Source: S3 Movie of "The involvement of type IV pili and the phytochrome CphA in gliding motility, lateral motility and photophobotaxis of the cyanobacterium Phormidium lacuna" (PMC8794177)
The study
The authors insert a kanamycin resistance cassette (KanR) into single genes of P. lacuna, including genes for type IV pilus components and the phytochrome gene cphA, and compare wild type and mutants on agar, in liquid and in light.

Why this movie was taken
It is one of a series filming wild type and each mutant in liquid. This strain has the cassette in chwA, a gene for a hypothetical protein with ChW repeats, and is used as a control for possible effects of the cassette itself. Filaments were cut and separated with a rotating knife (Ultraturrax), and filament suspension in kanamycin-free f/2 seawater medium was put in a 5 cm Petri dish without agar. Single transmitted-light colour view, 10x objective; no fluorescent marker is described. Recordings in this series are described as 30 s long, without time lapse; the exact frame interval is not given and many frames are duplicates. No clock or scale bar is visible.

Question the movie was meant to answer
Do filaments of this strain move in liquid medium, and if so, which ones and how?

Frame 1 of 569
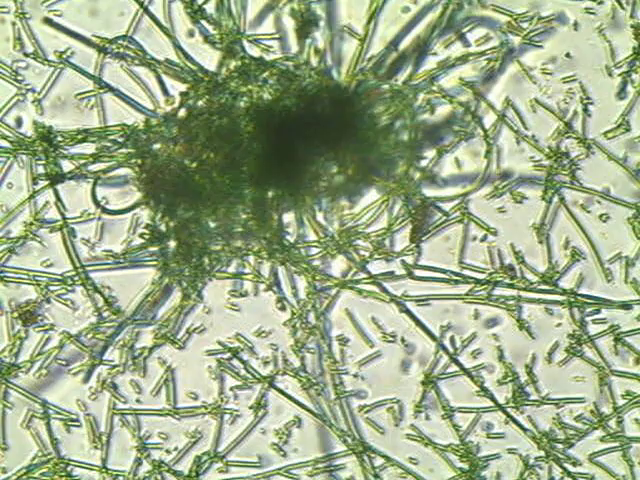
Phormidium lacuna grows as unbranched chains of photosynthetic cells, and each filament can behave as one motile unit. In related filamentous cyanobacteria, gliding depends on type IV pili, which extend, attach and retract at many cells along the chain, usually with secreted polysaccharide, so that the filament slides along its own axis and can reverse. Pili need something to pull on, so liquid without agar tests whether the dish floor, or other filaments, offer enough grip. This strain has intact pilus genes as far as described; the cassette sits in chwA, so movement here would argue that KanR itself does not stop motility.

The filaments are now in two states. Many have gathered into a clump dense enough for their pigments to block most of the light, with long single filaments and bundles radiating from its edge, some out of focus and so probably above or below the focal plane. Two filaments curve in smooth loops beside the clump, showing that the chains bend without breaking. Around them lie many short, straight pieces, probably made by the rotating knife, some only a few cells long. Whether the clump formed by active gathering, adhesion or incomplete separation cannot be told from one frame, nor can motility.

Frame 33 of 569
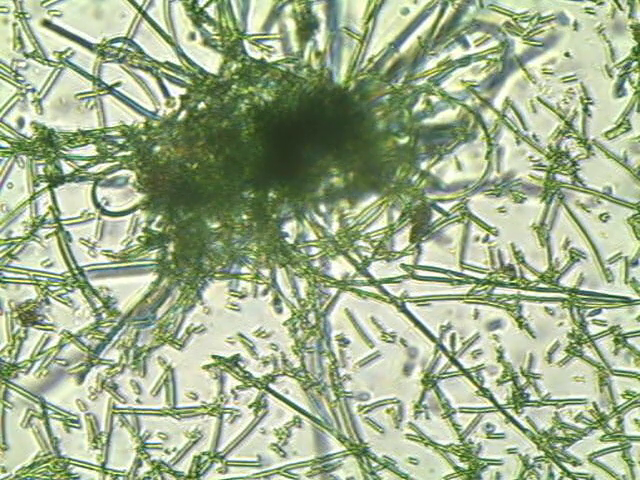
Filaments tied to the clump are already shifting, while the knife-cut pieces lying around it almost all stay in place. To the right of the clump, the defocused filaments swing sideways by roughly a filament width or more, and the clump's dense core shifts slightly with them. The short pieces nearby stay sharp and fixed, so a focus change or dish movement does not explain this.

Sideways motion is not gliding along the filament's own axis. More probably these arms are carried by their bases as filaments inside the clump pull on one another, although slow liquid flow could also sway parts that stand clear of the floor. Below the clump, one long filament's end shifts away from the clump by about a filament width, and several short pieces crossed on it move with it. They are probably stuck to the end, so the filament carries a small load rather than pushing past loose pieces; axial gliding is not evident. Both looped filaments keep their shape, so bending alone does not signal activity.

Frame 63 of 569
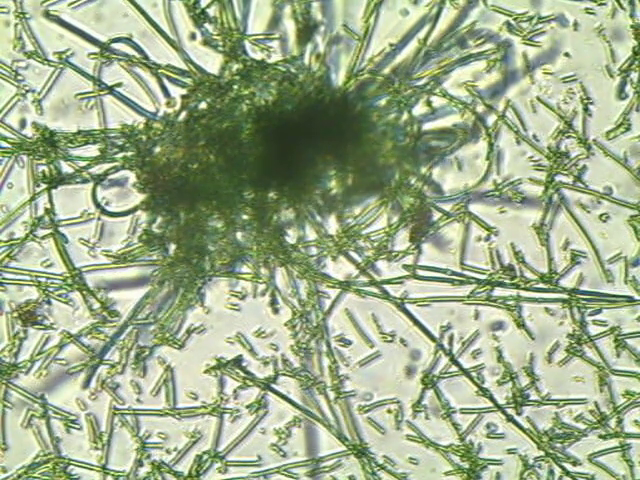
The filaments attached to the clump keep moving, and neighbouring arms now part company. Right of the clump, the bundle inside the large loop tilts and loosens into separate strands. The defocused arm just below it drifts the other way by about a filament width, steadily rather than in jerks. Left of the clump another arm swings down and blurs, so it is probably also tilting out of the focal plane. The dense core changes shape slightly.

Arms moving in different directions are hard to explain by one uniform current and fit better with filaments sliding against each other inside the clump, where pili could grip neighbouring filaments. Local eddies remain possible, and the pulling itself is hidden.

The loops and knife-cut pieces on the floor hold still, so whatever drives the arms does not visibly move these pieces. The long filament below the clump and the pieces stuck to its end hardly move, so its earlier shift has paused.

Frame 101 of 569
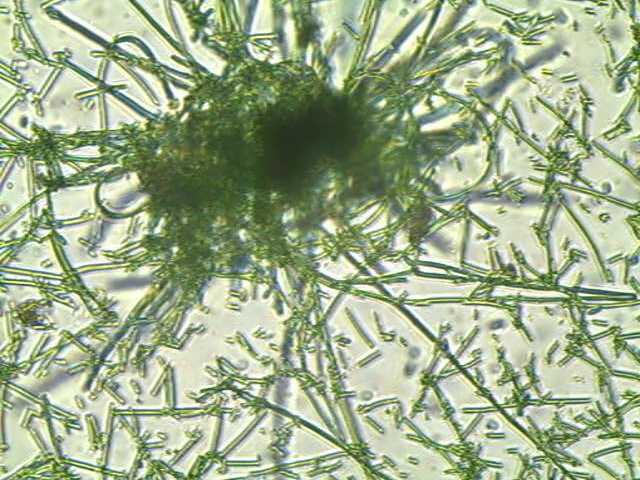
The long filament below the clump now moves again while most of the knife-cut pieces around it stay put. Its tip swings away from the clump, slowly at first and then faster late in the interval, and the end section bends while the rest of the shaft hardly shifts. Some of the pieces bunched at its tip are left behind as the tip pulls clear, while others go with it. One explanation is that pili on the tip cells drag it sideways against the floor or neighbouring pieces; another is release of stored bending as a sticky contact gives way. Clear axial advance is not evident.

The defocused arm beneath the clump also sweeps sideways by several filament widths, slowing toward the end. Left of the clump, the small loop keeps its curve; the blurred band that lay across its upper side moves off, and a defocused arm comes to lie slantwise across the loop, so arms at another height are passing it without bending it. Active pulling within the clump remains plausible but unseen.

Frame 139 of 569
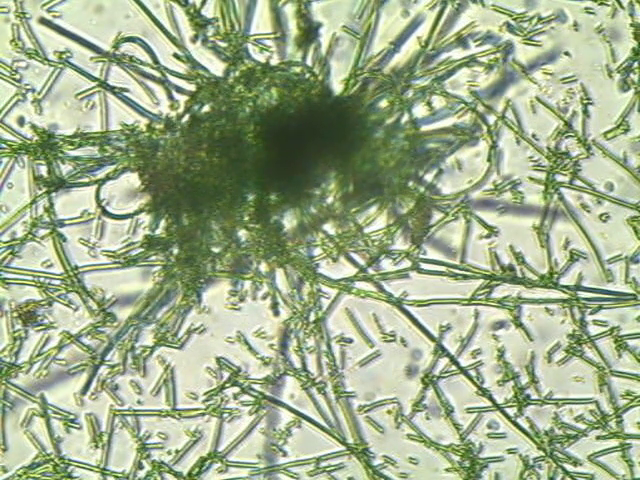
The clump is still turning its attached filaments in different directions, and this interval separates them well. Left of the clump, one defocused arm sweeps across the looped filament and out past its far side. Its nearer neighbour stays almost still at first, then swings the opposite way and blurs. The arm to the right of the clump also picks up late, moving sideways by a filament width or more, and the arm beneath continues its sweep more slowly.

Opposite swings on one flank, with different timing, weaken uniform flow further. They fit arms turned at their bases by filaments sliding inside the clump, though eddies could still contribute. The loop keeps its curve as the arm crosses it, so the two probably lie at different heights.

The long filament below the clump changes little: its end straightens slightly among the pieces, with no clear axial advance. The knife-cut pieces mostly rest, perhaps because they are too short to work against neighbours, or because they are stuck or damaged.

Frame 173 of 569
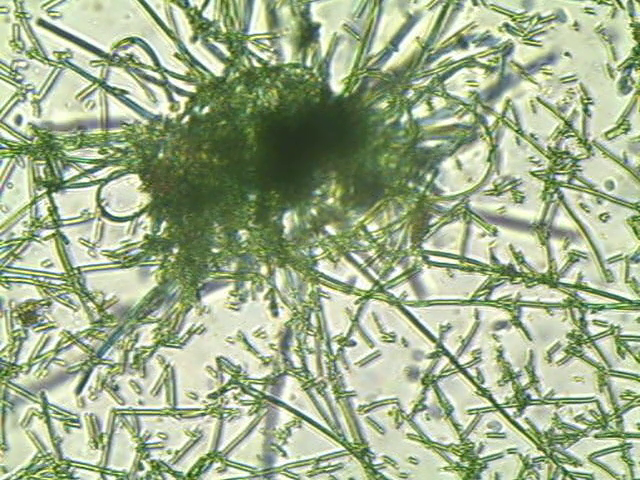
The clump keeps turning its free arms, and two neighbours to its right now swing the same way. The shorter arm, below the clump's right edge, sweeps inward under it quickly at first and then slows to a creep. The long defocused arm above it tilts in the same rotational sense, also mostly early. Because both slow at about the same time, they may share one moving base inside the clump. A local current could do this too, so the argument against flow still rests on the opposite swings seen earlier on the left.

A blurred arm comes clear of the filaments on the left flank late in the interval; it was probably hidden among them, but its path cannot be traced.

The long filament below the clump and nearly all the knife-cut pieces stay put. Movement here remains limited mainly to filaments anchored in the clump, consistent with, but not proof of, pili needing neighbouring filaments to pull on.

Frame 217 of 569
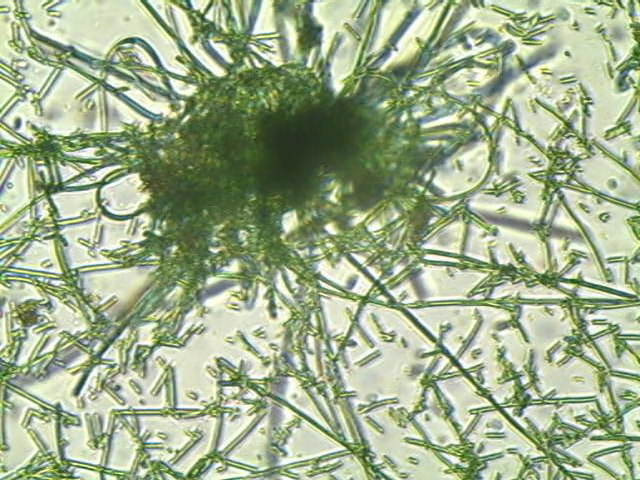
The clump is now swinging the blurred arm on its left flank, the one that emerged late in the last interval, and this time its path can be followed. It starts slowly, then sweeps away from the looped filament over several filament widths, tilting as it goes, until it overlaps the filaments at the clump's upper left. One of those, a long sharp filament, meanwhile dips the opposite way by about two filament widths.

The tilt suggests a pivot near the hidden base. A long arm would act as a lever, so a small slide or twist inside the clump, perhaps from pili pulling on a neighbour, could produce this wide sweep. Flow acting on a loosely hinged arm could look similar, but would not easily turn the sharp filament backwards.

The arms right of and below the clump stay nearly still, so the whole clump is not rotating. On the floor to the lower right, a separate filament with both ends in view is gliding: both ends have now moved nearly two filament widths along its axis, away from the clump, since the recording began. The knife-cut pieces around it keep their places, so neither flow nor dish drift explains this.

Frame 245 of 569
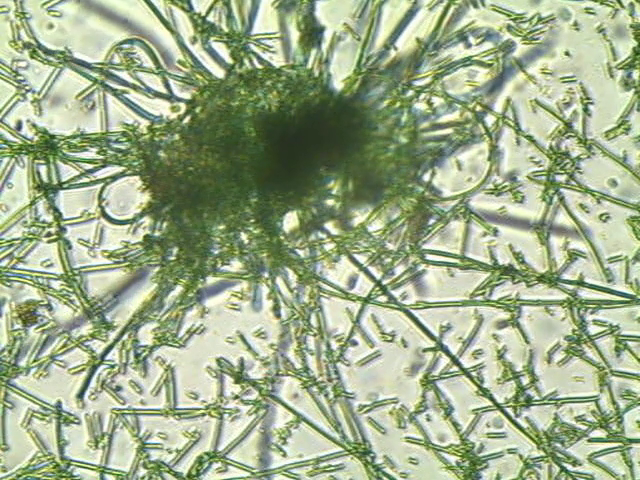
The clump keeps swinging its free arms, now mainly on the left, and its own filaments are visibly rearranging. The arm I followed before clears the filaments at the clump's upper left early on, then continues in the same direction until a wide gap separates them. The long sharp filament it crossed keeps dipping the other way, by two filament widths or more, until it lies along its neighbour. The blurred arm at the lower left turns in the same rotational sense as the rising arm and parts from its sharper neighbour, whose tip shifts slightly outward, by no more than about a filament width. The arm beneath the clump also drifts a little that way.

So the two blurred arms agree with each other but not with the sharp filament between them. A current along that flank would not easily do this; separate filaments turned at different bases fit better. A pale opening in the clump's lower part widens meanwhile, which favours filaments shifting inside it, perhaps by pili pulling on neighbours.

The right-hand arms barely move, so any twist is local. Most knife-cut pieces rest, while the separate filament to the lower right keeps gliding slowly along its axis.

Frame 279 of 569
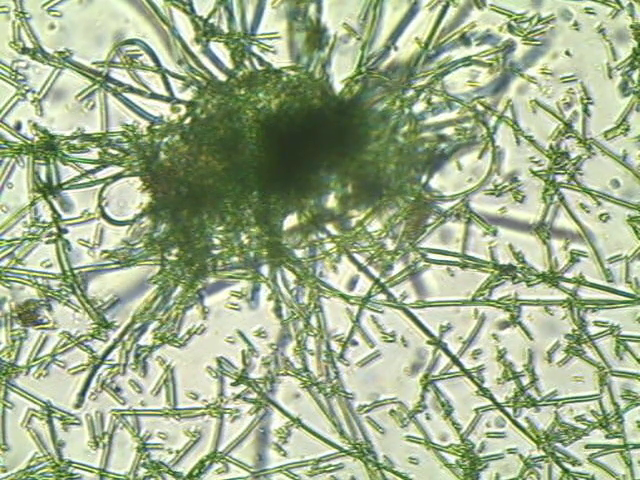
The clump's left side keeps turning its free arms in one rotational sense. The upper-left arm crosses the gap it had opened and ends beside the upright filaments on the clump's top, moving fairly steadily. The arm beneath drifts the same way by no more than about a filament width, while the long arm on the right hardly moves. This extends the case for a local twist among filaments in the clump, though a current curling around this flank is still possible.

The blurred arm at the lower left first broadens into two strands, then fades to a pale smear. It was probably a pair or bundle whose members separated and tilted farther out of focus; their individual paths are lost.

Its sharper neighbour's tip creeps outward along its own axis by about a filament width, continuing the earlier shift; since the first frames it has advanced about three to four widths. That fits slow gliding out of the clump, although being pushed or straightened from its base would look alike. Most knife-cut pieces rest, but the separate filament to the lower right still slides along its axis, both ends by less than a width in this interval.

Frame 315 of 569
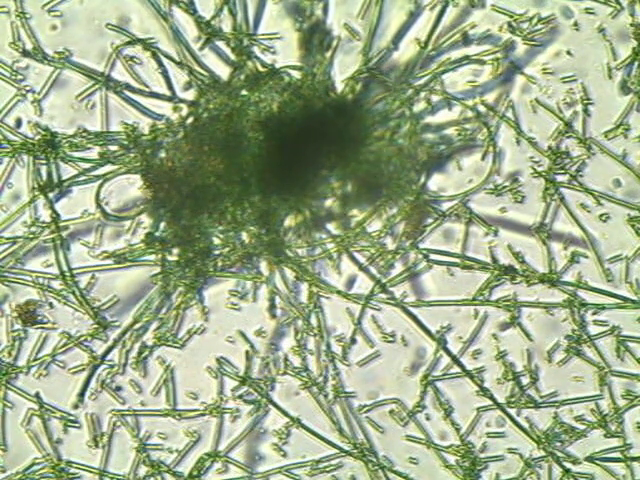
The clump goes on turning its left-hand arms in the same rotational sense. A new blurred arm emerges beneath the looped filament, first as a short streak at the clump's edge and then as a long shaft that swings up toward the loop, slowing in the second half. It may be one of the strands that faded at the lower left, tilting back toward focus, or a filament previously hidden under the clump. Its lengthening could be tilt rather than gliding. A base turned by filaments sliding inside the clump would fit, though a local current remains possible.

Upright filaments on top crowd together, while the pale opening lower in the clump partly fills, so the core rearranges both ways rather than steadily loosening. At the upper left, a thin filament that lay across an arched one snaps up over the arch late in the interval: its free end moves about five filament widths within ten frames, and the arch stays as it was. So sudden a jump, after a long rest, suggests bending stored in the filament and released as a sticky contact gave way; the clump's slow movements may have loaded it. The sharp lower-left tip barely advances, and knife-cut pieces mostly stay put.

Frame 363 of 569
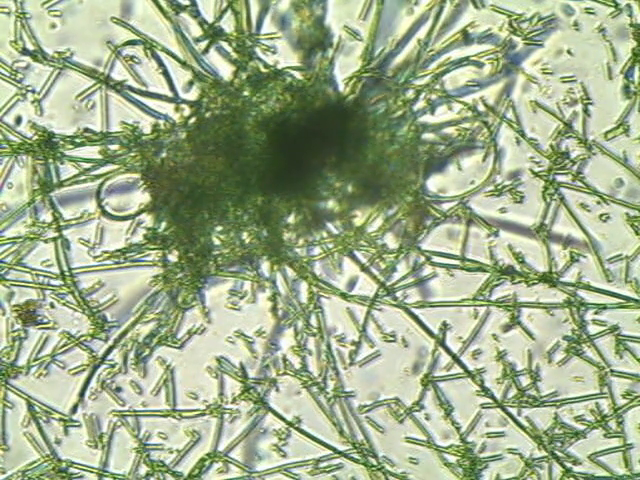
The clump's left flank keeps turning its free arms the same way: the blurred arm beneath the looped filament now sweeps up across the loop. It covers most of the distance early, then creeps, so it had only paused when I described it slowing. Fast and slow phases would fit filaments at its base catching, slipping and pulling on one another, perhaps through pili, though pulses in a local current could look similar. The arm stays out of focus and the loop does not bend as it passes, so the two probably lie at different heights.

At the upper left, the thin filament that snapped over the arch straightens further and its free end reaches outward by about a width, again consistent with stored bending being released, although sliding could contribute. The sharp lower-left tip edges outward by at most a filament width.

Movement is not confined to the clump. On the floor at the far lower left, the free end of a filament among the pieces swings sideways by about two widths, and the separate filament to the lower right goes on gliding along its axis. The long right-hand arm and most knife-cut pieces barely move.

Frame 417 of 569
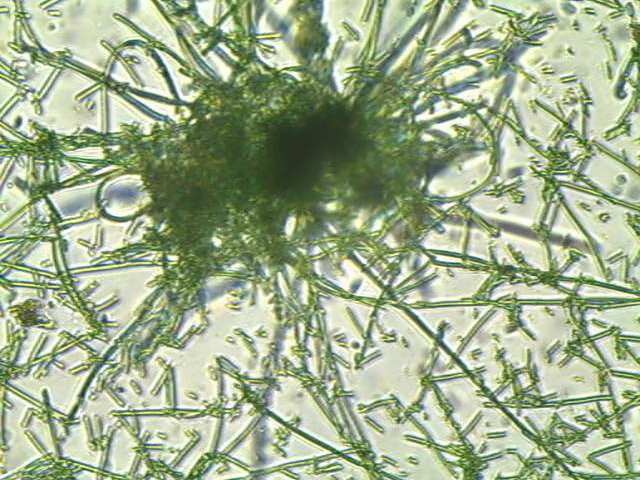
The clump's arms no longer all turn one way: the upper-left sweep has stalled while activity shifts to its underside. The blurred arm crossing the loop stops its upward swing and settles slightly back. At the lower left, the pale smear draws in against the sharp filament and vanishes early. Another blurred strand then emerges on the far side of that bundle and lengthens along the clump's lower edge. If it is the same strand, it passed behind the bundle, opposite to the earlier rotation, but the crossing is hidden. The arm beneath the clump also drifts back by about a filament width.

This weakens my idea of a sustained twist of the left side. Gliding filaments in other cyanobacteria reverse within seconds (PMC12286601), so reversals inside the clump could turn its arms back; elastic recoil or changing flow would also fit.

The sharp lower-left tip advances outward by nearly a filament width, adding to its earlier steps. At the far lower left, the floor filament whose end had swung aside swings back by several widths and crosses its neighbour again. Most other knife-cut pieces stay still, and the separate filament to the lower right keeps gliding.

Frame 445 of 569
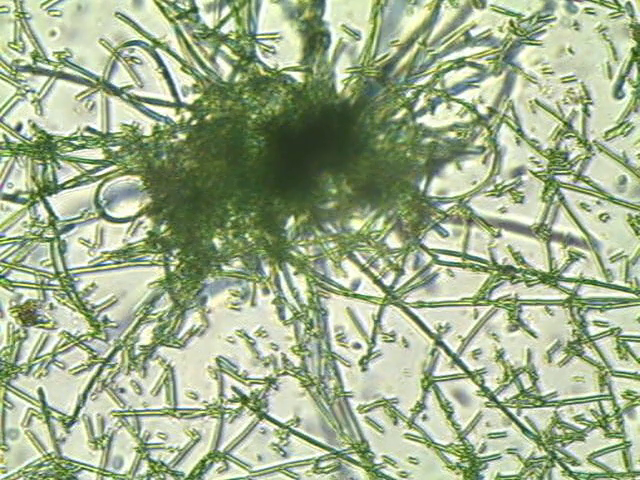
The clump is now driving a clear reversal on its underside: the blurred arm that had begun drifting back sweeps across by many filament widths, at a fairly steady pace, and passes the sharp bundle hanging below the clump. The bundle barely bends as the arm crosses, so the two probably lie at different heights, and the arm is not simply dragging along its neighbours. This is too large and sustained for elastic settling alone. It fits filaments at the hidden base reversing their pull, perhaps through pili, though a changed current could carry the arm too.

The pale opening in the lower clump narrows over the same period, which supports rearrangement near that base. At the upper left, the long sharp filament that had lain along its neighbour drops away from it late on, so its outer part comes into view. The arm across the loop fades without a clear new swing.

The sharp lower-left tip slides outward by about another filament width, past pieces that stay where they are, so its advance is not a shift of the floor. Most knife-cut pieces rest. The separate filament to the lower right has now glided more than four widths from where it started.

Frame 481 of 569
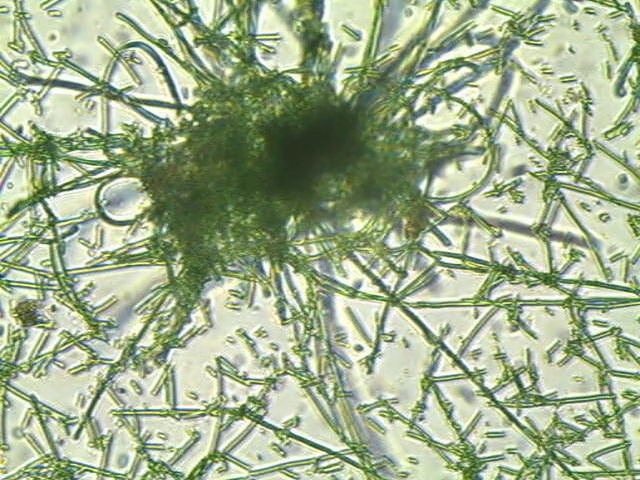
The clump's left and lower sides now turn together, in the sense opposite to the earlier twist. The long sharp filament at the upper left swings down away from its neighbour early, then nearly stops. A dark filament end beyond the loop tilts the same way, and the blurred underside arm continues across the hanging bundle to its far side, more slowly than before. The sharp lower-left filament joins in more gradually, straightening and shifting its tip by about two filament widths, partly outward.

The tuft at this filament's base moves with it, so the arms are probably carried by a shared patch of clump that has reversed its twist, rather than each reversing alone. Filaments reversing their pull inside, perhaps through pili, would explain that; a reversed local current remains an alternative. The tip now lies eight to nine widths farther out than at the start, more than straightening this gently curved shaft could give, so the filament is probably also sliding out of the clump. Below the clump, the long filament's end and its load of stuck pieces swing away by about two widths. The loop, the long right-hand arm and most knife-cut pieces stay put.

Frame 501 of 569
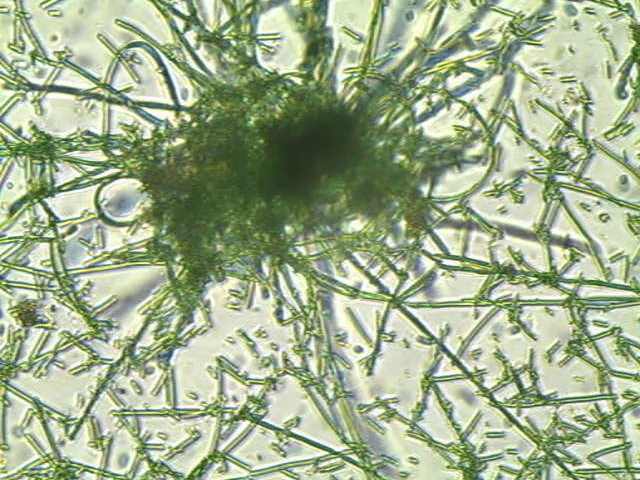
The clump's reversed twist is slowing on the left while filaments on its right side begin to rearrange. The long sharp filament at the upper left settles down by only about a filament width more, and the underside arm nearly stops beyond the hanging bundle. The lower-left tip swings sideways by less than a width and stops advancing, so its outward slide comes in steps rather than at a steady speed. A blurred strand darkens inside the small loop and the smear below it strengthens, so out-of-focus filaments are probably still tilting there, though their paths are not traceable.

Inside the large loop, the bundle that had ended in a pointed strand sags and frays into several strands over the second half, while the loop itself keeps its shape. Filaments sliding past one another within the bundle, perhaps through pili, would separate them this way; so would tilting or a small eddy. The long right-hand arm shifts by less than its width, and most knife-cut pieces stay fixed, so movement still centres on the clump.

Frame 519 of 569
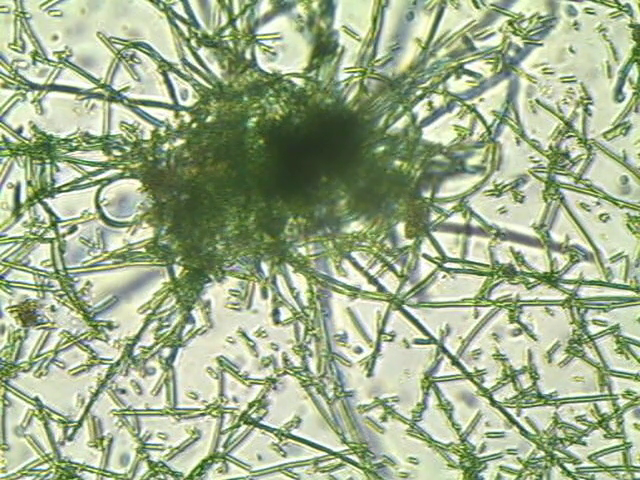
The right side of the clump is now the most active, and its filaments separate in a continuing, gradual movement. Inside the large loop, the frayed bundle sags further and opens into distinct strands that reach toward the loop's outer curve. Above it, a defocused arm swings downward, away from the sharp filaments beside it, and more of its shaft stands clear. Both turn in the same sense, so a shared base shifting inside the clump could carry them, perhaps through pili pulling on neighbours. Strands that seem to lengthen may be tilting or sliding, and a local current could also carry them. The loop keeps its curve, so it is not being dragged along.

At the upper left, the thin filament that had stood clear of the arched one swings down onto it, in the reversed sense. The dark end beyond the small loop also steepens. The underside arm, long right-hand arm and most knife-cut pieces barely move. The separate filament to the lower right still glides along its axis; its two ends have now moved between five and six widths from where they began.

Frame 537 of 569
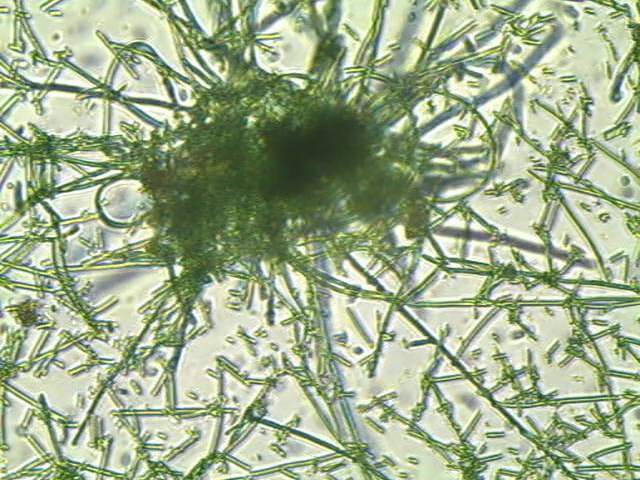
The right side of the clump keeps turning its free filaments downward, and the motion now extends to the long right-hand arm, which had stayed almost still. The defocused arm above the large loop swings farther from the sharp filaments beside it until most of its shaft stands clear. The frayed bundle inside the loop sags steadily, and its lowest strand closes much of the gap to the loop's lower curve. The long arm's outer end drifts the same way by about a filament width.

The left side had just turned in the opposite sense, so the clump is not rotating as one body. Separate patches, each probably shifted by filaments pulling on neighbours through pili, fit better, though paired eddies could look similar.

The sharp lower-left tip resumes its outward advance by nearly a filament width while its shaft swings toward the clump's underside. Beside its base, more of a second filament's dark end comes clear of the same tuft, by sliding, tilt or swing. The loop and most knife-cut pieces hold still.

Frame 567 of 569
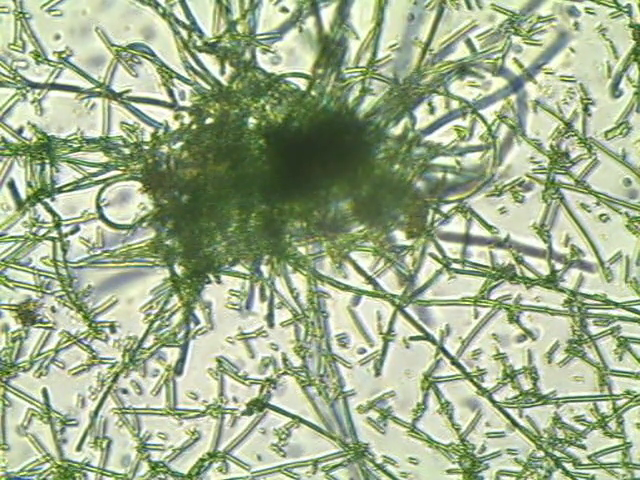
The clump's right-hand filaments are still moving at the end of the recording, mostly more slowly. Inside the large loop, the lowest strand sags until it overlaps the loop's lower curve, while the defocused arm above and the long right-hand arm drift by about a filament width or less. The loop barely bends, so contact with the strand is not established. Below that arm, the outer parts of long, sharp filaments bow gradually away from the clump's midline. Below the clump, the long filament's end swings back by two widths or more, carrying its knot of stuck pieces.

The lower-left tip slides outward by about another width as its shaft swings, and the second dark end beside its base also reaches farther out, so filaments are probably gliding out of this tuft.

Overall, filaments in or touching the clump swing, bend and reverse, and most short knife-cut pieces stay put. One separate floor filament has glided between six and seven widths along its own axis, both ends together, past resting pieces. That is hard to explain by flow, so KanR itself does not abolish gliding in this chwA strain. Whether pili cause the wider swings needs comparison with pilus mutants.

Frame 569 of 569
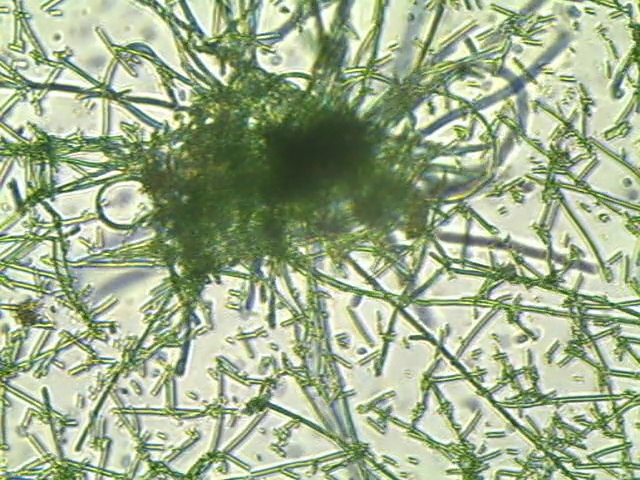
The clump and its attached filaments show no resolvable change across these last two frame steps. The right-hand arms, the lower-left tip and the knife-cut pieces all hold their places. The clump's swings earlier built up over tens of frames, so such a short interval cannot show whether the filaments have stopped. It shows only that no arm made a sudden jump as the recording ended.

The answer for this strain therefore rests on the earlier intervals: filaments held in or touching the clump swing and reverse, one at the lower left also works its way outward, and a separate filament on the floor glides steadily along its own axis. The steady glider is the strongest sign of active movement, because pieces around it did not move. The swings suit pili pulling on neighbouring filaments, but that pulling stays hidden and liquid flow is not excluded for them.

